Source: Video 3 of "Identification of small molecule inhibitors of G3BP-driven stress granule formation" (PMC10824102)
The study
The authors design small molecules meant to bind a pocket in the NTF2L domain of G3BP1, an RNA-binding protein of stress granules (cytoplasmic assemblies of RNA and protein), and test what the compounds do in vitro and in living cells under stress.

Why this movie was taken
It belongs to a dose series in which cells are preincubated with a compound for 20 min and then exposed to 500 µM sodium arsenite (oxidative stress), with the compound kept present. The compound here is G3Ia′, the enantiomer of G3Ia, made as a control. Human U2OS cells stably express G3BP1-GFP (green), which reports where G3BP1 is. Four panels show separate fields, left to right: 0 (DMSO vehicle), 5, 20 and 50 µM G3Ia′. Live spinning-disk confocal imaging, 60× oil objective, one image per minute; the printed clock runs from 2 to 30 min. No scale bar is shown in the frames.

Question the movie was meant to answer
How is G3BP1-GFP distributed in the cells over time during arsenite exposure, and does this differ between doses of G3Ia′?

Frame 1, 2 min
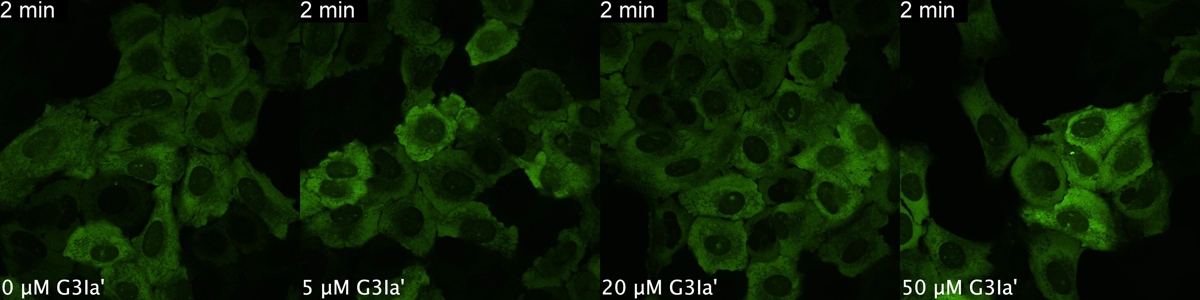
G3BP1 is still dispersed through the cytoplasm in every field, so these cells have not visibly begun assembling stress granules. G3BP1-GFP fills the cytosol around small unlabelled gaps, probably vesicles and organelles that exclude it, and is much weaker in the nuclei. A few nuclei contain small spots, and one cell at 50 µM has a compact bright focus beside its nucleus. A lone focus this early is not a stress response across the population, and its identity is unclear. Brightness varies from cell to cell, most simply because expression of the reporter differs.

From other work, arsenite activates the kinase HRI, which phosphorylates eIF2α and blocks translation initiation. Ribosomes then run off, exposing mRNA that G3BP1 can bind. G3BP1 dimerizes through its NTF2L domain, and its RNA-binding regions let it link mRNAs into a network that condenses into granules. An NTF2L pocket also binds short motifs in partners such as caprin-1 and USP10, which tune that network.

The experiment asks whether G3Ia′ changes this step. As a mirror-image control it should fit the chiral pocket poorly, but that has to be tested. After 20 min of preincubation, even 50 µM has not visibly displaced G3BP1 from its diffuse cytoplasmic state.

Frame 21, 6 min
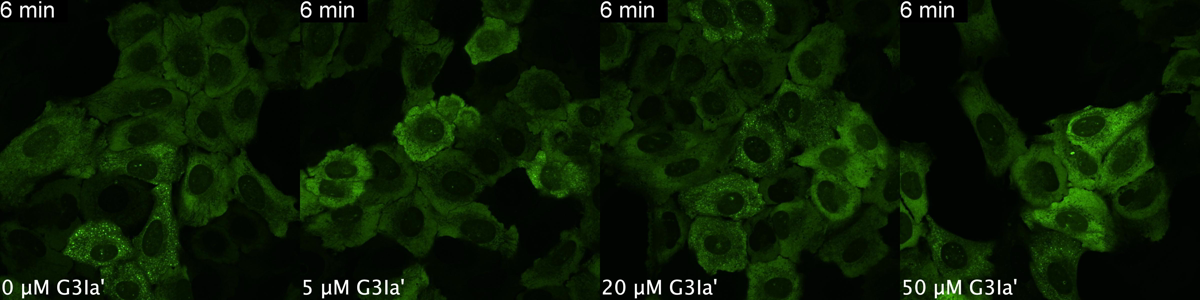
Stress granule assembly has begun, cell by cell. In the vehicle field, G3BP1 stays dispersed until about 4 min; one strongly expressing cell turns grainy by 5 min, and by 6 min it and a few neighbours hold many small cytoplasmic puncta. At 20 µM G3Ia′, several cells go from nearly smooth to speckled within about a minute. Such an abrupt onset fits a threshold: ribosome-free mRNA probably accumulates unseen until the G3BP1–RNA network can condense at many sites at once. G3BP1 remaining between the puncta shows that recruitment is partial.

Most cells are still diffuse, so each apparently reaches the threshold at its own time. More G3BP1 could lower it, but expression is not the whole story, since the brightest cells at 50 µM remain largely smooth while a dimmer one there shows faint specks. The 5 µM field shows at most faint graininess. With no ordering by dose and so few responding cells, these differences cannot yet be attributed to G3Ia′, although 20 µM clearly does not prevent onset.

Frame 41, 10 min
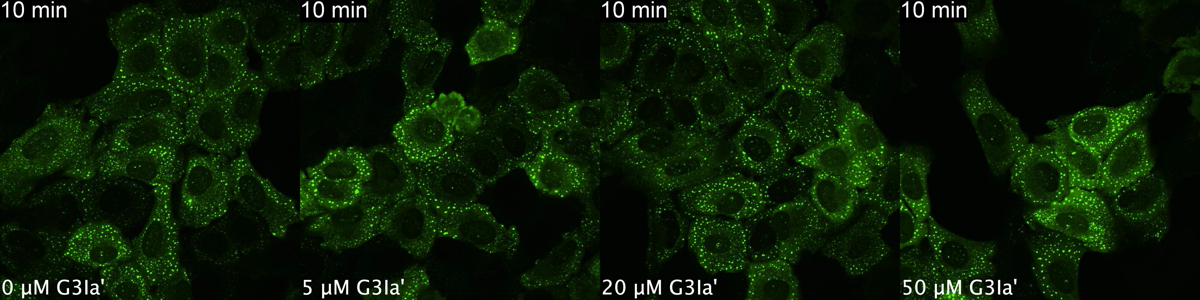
Stress granule assembly has now spread through nearly the whole population at every dose. Most cells that were smooth at 6 min become grainy at 7 to 8 min and hold distinct G3BP1 puncta by 9 to 10 min. Brighter cells tend to start slightly earlier, so more G3BP1 may lower the threshold, but it does not set the order alone: at 50 µM, the cell that leads and the round cell beside the brightest ones hold similar amounts of G3BP1, yet start about two minutes apart.

Within each cell, many fine puncta appear across the cytoplasm, then brighten while the G3BP1 between them dims. This suggests that the granules grow by drawing on the dispersed pool; fusion may contribute, but minute-spaced images cannot show it. The juxtanuclear focus keeps its brightness, so it is probably not an arsenite-induced granule. Some nuclear spots were also present before stress took hold, but many nuclei gain new ones in step with the cytoplasmic granules, including that of the round 50 µM cell, which had none. These could be small granules in the thin cytoplasm over or under the nucleus, or G3BP1 gathering on nuclear RNA; one optical section cannot tell.

A bright cell at 5 µM lags, but 50 µM keeps pace with vehicle. G3Ia′ therefore does not visibly prevent condensation, as expected if the mirror-image compound engages the NTF2L pocket poorly; smaller effects would need counting.

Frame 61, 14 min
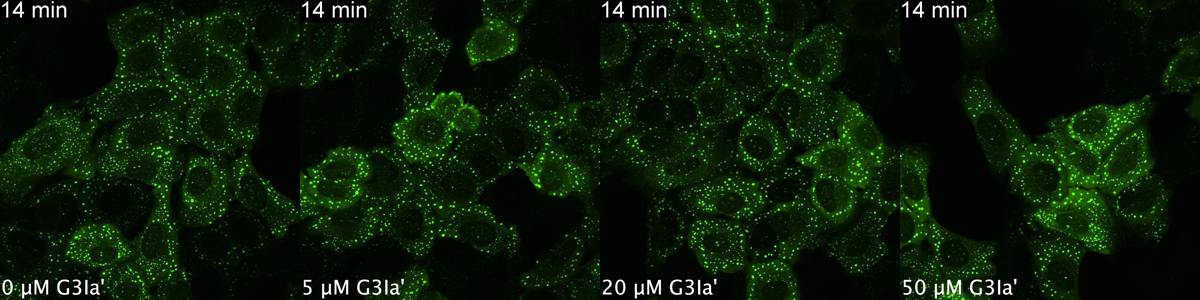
Stress granules are now growing mainly by recruiting more G3BP1, rather than appearing as a new wave. From 10 to 14 min the number of G3BP1 puncta stays nearly constant at every dose, changing by less than a tenth, while the signal they hold rises by about a third in vehicle, 5 and 20 µM and by about a fifth at 50 µM. Over the same minutes the dispersed pool falls by about 5 to 10%, which is where the added G3BP1 probably comes from. In the round 50 µM cell, the puncta around the nucleus brighten with only a small loss in number. The change is gradual, unlike the abrupt onset. Some neighbouring granules may also meet and fuse, which in other work depends on microtubules (PMC3216988), but fusion alone would leave total granule signal unchanged, so it cannot account for this growth.

The brightest cells still hold a conspicuous dispersed pool between their granules, and one at 50 µM keeps dense small puncta at its ends. If G3BP1 alone set the threshold, the pool left outside should be similar in all cells, so ribosome-free RNA or a partner protein may be limiting there. Granules at 50 µM G3Ia′ mature much as in vehicle, with no visible dissolution.

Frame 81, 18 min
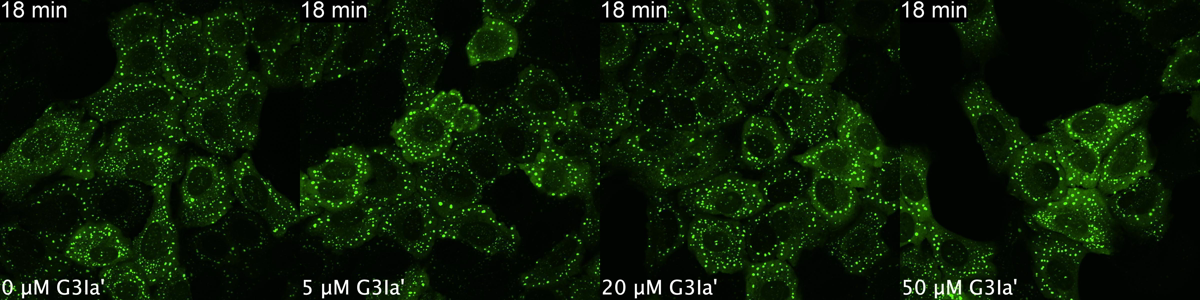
Stress granule assembly has passed its fast phase, and the cells are now slowly remodelling granules they already have. From 14 to 18 min no field shows a new wave of puncta or dissolution. Two processes now overlap. Recruitment continues more slowly: granule signal rises by about 9 to 18%, and although the dispersed pool falls by only 1 to 2%, that pool still holds most of the G3BP1, so a small fall can supply much of the gain. Coarsening also starts to show, as granule number drops by 2 to 10%; in a bright lobe of the 20 µM group, several dozen small granules become about half as many larger ones between 10 and 18 min. Merging is the likely cause, although individual mergers are hard to follow at one image per minute.

Granules also have a preferred place: in two 20 µM cells they ring the nucleus, while the outer cytoplasm holds dispersed G3BP1 but few granules. G3BP1 alone is therefore not sufficient there; perhaps untranslated mRNA is more plentiful near the nucleus, or microtubule transport gathers granules inward.

The bright 50 µM cells keep abundant granules like those in vehicle, so the highest dose of G3Ia′ shows no obvious delayed effect on granule maintenance.

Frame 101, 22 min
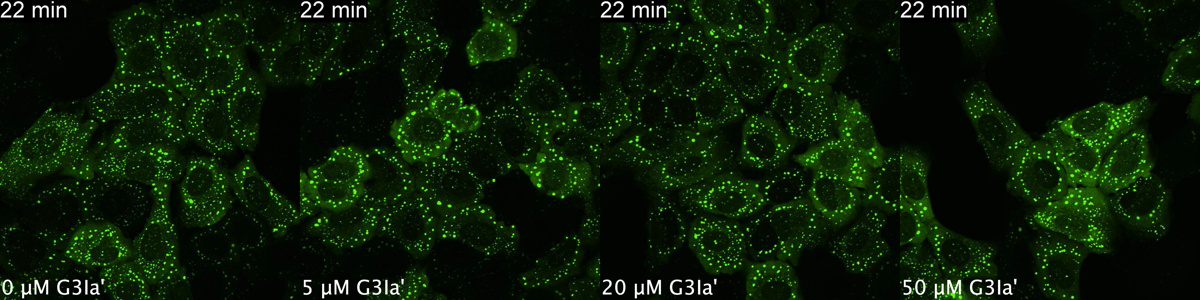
The cells are holding their stress granules near a slowly changing steady state. From 18 to 22 min, no dose shows a new wave of assembly or clearance; granule number falls by about 5 to 9% while the signal in granules rises by about 5%, so coarsening goes on with little further recruitment. In the 20 µM cell whose granules ring its nucleus, two neighbouring G3BP1 granules come into contact by 19 min and stay together through 22 min as a two-lobed body carrying roughly their combined signal. They have touched but not rounded into one.

Merging is therefore probably inefficient: a pair of large granules beside a bright cell's nucleus also stays close together but separate, and dimmer cells keep many small granules. Crowding, limited movement or a stiffening RNA–protein network could each slow fusion.

The bright cells still hold dispersed G3BP1, so this pool is not being steadily exhausted. Granules also persist at 50 µM as in vehicle, again giving no sign that G3Ia′ destabilizes the network.

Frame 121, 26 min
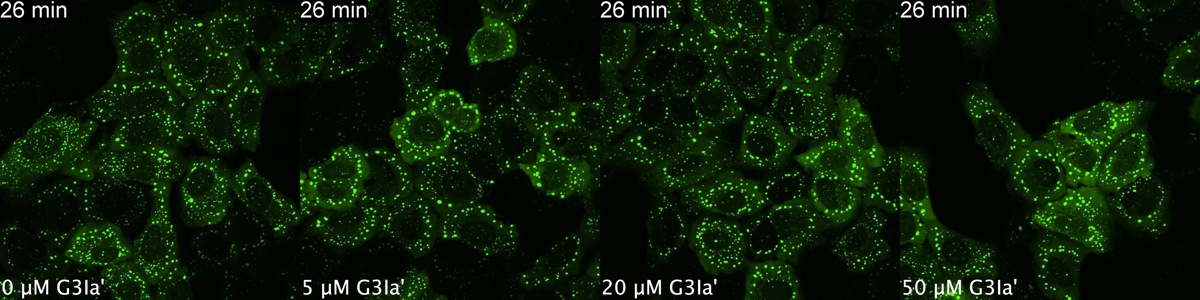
The cells keep their stress granules and change them only locally; from 22 to 26 min no dose shows new assembly or dissolution. In the round 50 µM cell, a single elongated G3BP1 granule beside the nucleus keeps roughly constant signal to 25 min, then becomes longer, curved and about 30% brighter in total at 26 min. A smaller granule has probably come against it in the narrow space between nucleus and cell edge. It has not rounded up, so either fusion is slow or the granules are only touching or confined; these images cannot resolve which.

In the bright cell below, large granules on one side of the nucleus and dense small ones toward the cell's ends persist together. Material passing through the cytosol from small granules to large ones must therefore be slow, which leaves encounters between granules as the likelier route to coarsening.

Arsenite is still present, so translation probably remains blocked and keeps supplying the RNA that holds the network together. Granules at 50 µM G3Ia′ still persist as in vehicle.

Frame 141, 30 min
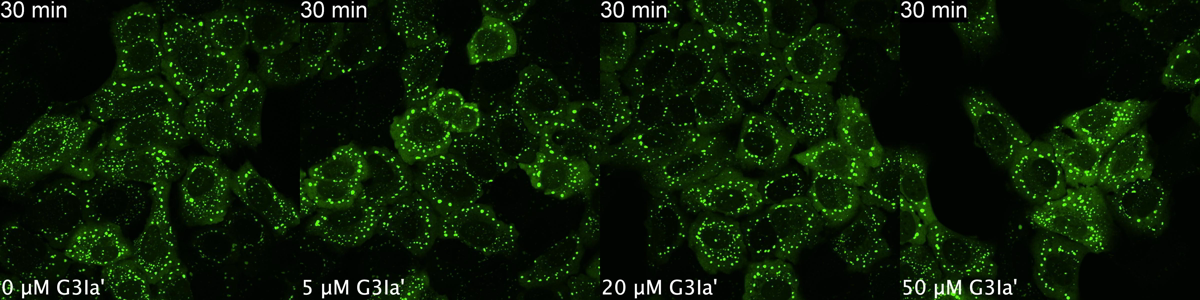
The cells end the half hour with their stress granules maintained, and no dose shows a new wave of assembly or clearance from 26 to 30 min. In the round 50 µM cell, the curved G3BP1 body beside the nucleus stretches further at 27 min and by 28 min has parted into a larger and a smaller granule, about three to one, whose combined signal is close to that of the stretched body. They remain apart at 30 min. The two had therefore probably touched without fusing, or fused only partly and were pulled apart in the confined space, which again points to inefficient merging. The rod-like body beside its neighbour's nucleus is the focus that was there at 2 min, with nearly the same total signal, so it is not a product of granule fusion; its identity is uncertain.

Dispersed G3BP1 persists around the granules, consistent with a standing balance between the two pools while arsenite remains present. At up to 50 µM, G3Ia′ has not visibly blocked granule onset, growth or maintenance. This is the behaviour expected of an inactive enantiomer, but this movie measures neither pocket binding nor G3Ia's effect, and subtle differences would need granule counts.

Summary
Arsenite stress turns dispersed G3BP1 into cytoplasmic stress granules. From other work, arsenite triggers eIF2α phosphorylation, ribosomes run off, and the exposed mRNA is crosslinked by dimeric G3BP1 into a condensed network. The movie reports only the G3BP1 step. At 2 min G3BP1 is diffuse in the cytoplasm and weak in nuclei. A few cells become grainy at 5 to 6 min, and most follow at 7 to 10 min, each switching within a minute or two, as expected of a threshold. Many fine puncta appear at once, then brighten while the G3BP1 between them dims. From 10 to 14 min granule number is nearly constant while granule signal rises by about a fifth to a third, so growth is mainly recruitment from the dispersed pool. From 14 min recruitment slows and granule number slowly declines, so the cells drift toward fewer, larger granules, probably by merging. Merging looks inefficient: granules touch without rounding up, and one pair parts again. No new wave of assembly or clearance follows through 30 min. Some dispersed G3BP1 remains, suggesting a standing balance while stress continues.

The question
G3BP1-GFP goes from diffuse at 2 min to punctate in most cells by 10 min, then sits in coarser, persistent granules through 30 min. This course is broadly the same in vehicle and at 5, 20 and 50 µM G3Ia′: granule signal reaches half its final level at 9 to 10 min at every dose. Early differences at 6 min follow no dose order. At 30 min granules hold less of the whole-field signal at 50 µM (about 11%) than in vehicle (about 21%), but sampled cells give similar medians (about 20 to 25%) at every dose, so the few very bright 50 µM cells with large dispersed pools may explain this. In the companion movie of G3Ia itself, the same measure falls from about 19% in vehicle to under 4% at 50 µM. The movie answers clearly that G3Ia′ causes no obvious block or dissolution, but does not exclude a small effect at 50 µM: each dose is one field and expression varies. It tests neither pocket binding nor compound uptake.

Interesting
Bright cells keep a conspicuous dispersed G3BP1 pool between granules through 30 min. RNA or a partner may be limiting there, although out-of-focus light could contribute. Moderate confidence; measure dispersed against total G3BP1 per cell, and repeat while varying free mRNA or caprin-1.

Neighbouring cells start minutes apart. Brighter cells tend to start earlier, though fine puncta are easier to detect in them, and two 50 µM cells of similar brightness start about two minutes apart. Cells may also differ in arsenite uptake, HRI signalling or ribosome run-off. Fairly sure of the asynchrony, unsure of the cause; image a translation reporter alongside G3BP1 and relate its shutdown to onset.

Many nuclei gain small G3BP1 spots as the cytoplasmic granules form. They may be granules just above or below the nucleus, or G3BP1 on nuclear RNA. Fairly sure they appear, unsure where they lie; take z-stacks with a nuclear envelope marker.

In some cells, such as two at 20 µM, granules ring the nucleus while outer cytoplasm holds dispersed G3BP1 and few granules. Untranslated mRNA may be richer there, microtubules may gather granules, or the thin cell edge may offer too little volume. Low to moderate confidence; take z-stacks, label poly(A) RNA and depolymerize microtubules with nocodazole.

